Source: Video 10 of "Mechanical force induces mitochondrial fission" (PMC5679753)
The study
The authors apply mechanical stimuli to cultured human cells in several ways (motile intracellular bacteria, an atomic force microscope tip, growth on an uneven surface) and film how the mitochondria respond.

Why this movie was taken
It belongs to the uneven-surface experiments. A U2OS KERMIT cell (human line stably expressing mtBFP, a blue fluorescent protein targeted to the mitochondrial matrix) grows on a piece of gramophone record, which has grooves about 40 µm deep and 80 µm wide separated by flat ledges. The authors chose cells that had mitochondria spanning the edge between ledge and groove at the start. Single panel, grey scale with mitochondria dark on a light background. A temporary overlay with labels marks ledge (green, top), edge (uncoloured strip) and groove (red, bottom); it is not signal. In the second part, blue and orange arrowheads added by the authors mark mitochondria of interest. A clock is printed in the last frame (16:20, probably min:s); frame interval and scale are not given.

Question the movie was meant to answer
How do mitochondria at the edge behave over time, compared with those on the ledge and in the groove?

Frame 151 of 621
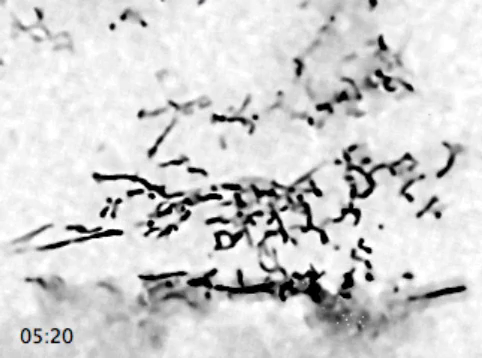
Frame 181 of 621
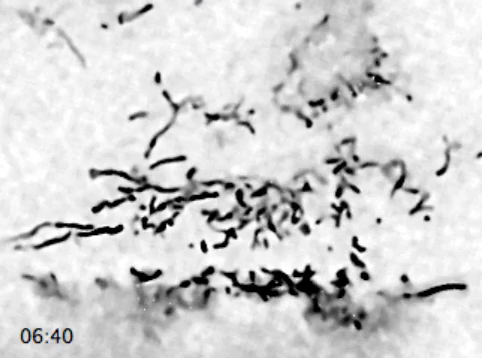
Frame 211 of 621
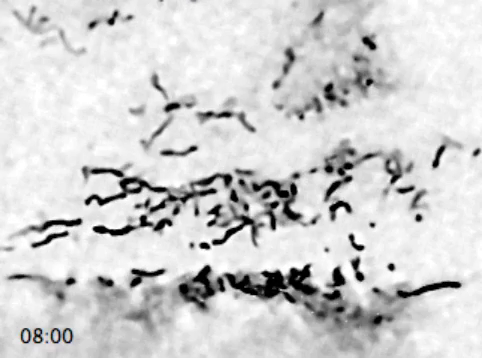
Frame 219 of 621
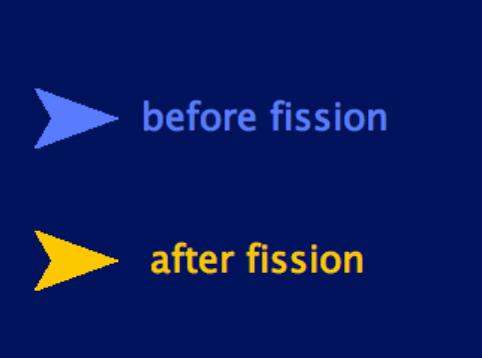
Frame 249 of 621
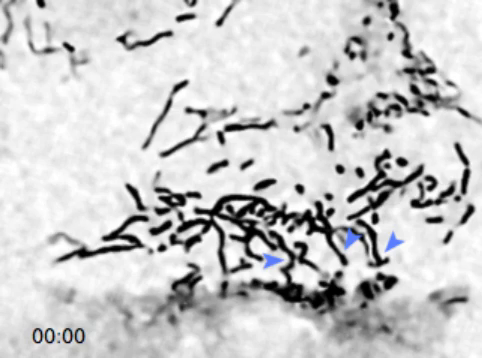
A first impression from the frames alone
Asymmetric rewiring: the edge network relinks toward the ledge but not across the bend. Seen: a slack, narrow bridge to the rim is present at 5:20. No lasting bridge is visible from about 6:00 to 16:20, although rods, rings and arches keep joining on the ledge side. By 13:40-15:20 a long chain runs from the network to the right-hand ledge cluster. Established: fusion needs tubules brought together, usually by transport along microtubules. Inference: severed ends may fail to reconnect because few mitochondria are carried into the gap, not because fusion is off. Alternatives are withdrawal of the whole network from the rim, microtubules turning to run along the edge, or a bridge at an unimaged depth. The shift in focus at 13:40 also exaggerates the ledge-side continuity. The background predicts division at the edge, not failure to reconnect.

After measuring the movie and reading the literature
Split mitochondria drift apart, so seldom rejoin there
In one cell bent over a plastic edge the mitochondrial network breaks and the visible gap stays open for ten minutes as the two halves move apart and little enters between them, while in one altered cell of the same study a strand crosses such an edge, breaks, and crosses again.

Mitochondria are normally cut and rejoined; in HeLa and mouse cells fission followed by fusion is the commonest sequence. The first reader noticed that in a cell draped over a record groove, the cut at the bend did not heal while the ledge side seemed to relink.

What could not be tested comes first. True fusion, matrix continuity, microtubules and depth are invisible here, the matched control (a severed tubule on flat ledge) is missing, and no other untreated time course exists in the files.

The lasting gap is seen in 1 of 1 cell. The best path across it fades from clear to faint at 5:20 and stays at background in 31 of 31 time points from 6:20 to 16:20. Some dips and recoveries before 6:00 are ambiguous. The empty band widens from 5 to 26 px, the network withdraws about 19 px from the rim, and occupancy falls below 1%.

The ledge half of the claim is weak. Piece length and branching fall, then recover in one step at 13:20 with the focus change. Only one tested link rises earlier, from 10:40, and it had been as strong once before. A flat ledge strip keeps its few mitochondria, but it too stays unlinked vertically in all 50 time points, which goes against a special failure at the bend.

One strand reaches toward the gap at 11:00-11:40 and becomes a ledge-side loop by 12:20. In Video 12, 1 of 3 examples forms a strong bridge, loses it, and forms it again later; another is suggestive and the third could not be measured. Intermediate contacts mean the interval between the strong bridges was not surely empty. That cell overexpresses CLIMP-63. So bridging over an edge is possible, but the observation is one cell wide.

The simplest account is division, withdrawal and too few meetings. The first two are seen; the third is inferred. A matrix-free connection remains possible, because Fig. 5 shows such tubules in DRP1-depleted, MFF-overexpressing cells.

The source already reports the main fact for this very cell: mitochondria vacate the edge by dividing and then moving away, and plots fission times in the response letter. It does not discuss reconnection, and my searches found no study of re-fusion across a bend. What is left is an open question: is division maintained by few entries, or by repeated bridging and cutting? Matrix photoactivation with an outer-membrane label in 3D would decide it.

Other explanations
1. Focus: explains most of the late ledge continuity (about 90%); not the gap, which opens 7 min earlier.
2. Matrix-free bridge: mtBFP marks only the matrix. Fig. 5E-H shows thin tubules with MFF and, in 5G,H, continuous outer membrane but no matrix signal, including tubules over a groove edge in 5E. Those cells lack DRP1 and overexpress MFF, so they show it is possible, not that it occurs here. About 10-15%; untested.
3. Bridge at another depth: about 10%. Against: both sides withdraw and bridges at 5:20-5:40 were visible.
4. Repeated bridging and cutting: strong in 1 of 3 Video 12 examples; in the main movie only the ambiguous dips before 6:00 and the 11:00 strand. After 6:20 about 10%.
5. Microtubules along the edge or a transport barrier: untested; about 15% as an added cause.
6. Whole-cell drift: all parts go left 34-50 px, but network and rim differ vertically, so not sufficient.
Flat control, mixed: a flat ledge strip of equal height keeps 2-5 objects and 4-11% occupancy, so emptying is specific to the gap in this cell. But its best vertical path stays at 21-49 in 50 of 50 time points: a flat-area band was also unlinked throughout, which goes against calling non-linkage special to the bend. That band was not cut at the start, so the matched control (a severed tubule on flat ledge) is missing.

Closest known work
PMC5679753 (source, opened): nearest; same cell, gap and withdrawal. Left as new: only the question of reconnection and the repeat bridging in one Video 12 example.
PMC3359327 (opened): HeLa and MEF; fission followed by fusion is the commonest sequence (0.41-0.42); no edge or topography.
PMC4801864 (opened): microtubules needed for mitochondrial movement, fission and fusion in Dictyostelium; different organism.
PMC7478960 (search result only): KIF5B-driven thin mitochondrial tubules, a lead for the 11:00 strand.
PMC4565121 (search result only): model of microtubule density and mitochondrial connectivity.
Searches found no study of mitochondrial re-fusion across a bend.

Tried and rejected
Counting fusion events: 2D crossings at 20 s cannot be told from fusion. Piece length and branching as evidence of ledge relinking: follow focus. Rim contact of the 11:00 strand: inconclusive. Straight-ridge search in the gap: dominated by isolated rods. Video 12 example 3 path measure: window invalid, zeros. Example 1: fixed window, only suggestive. Empty-row width reads zero before 7:00 by design. Piece distance depends on size thresholds.

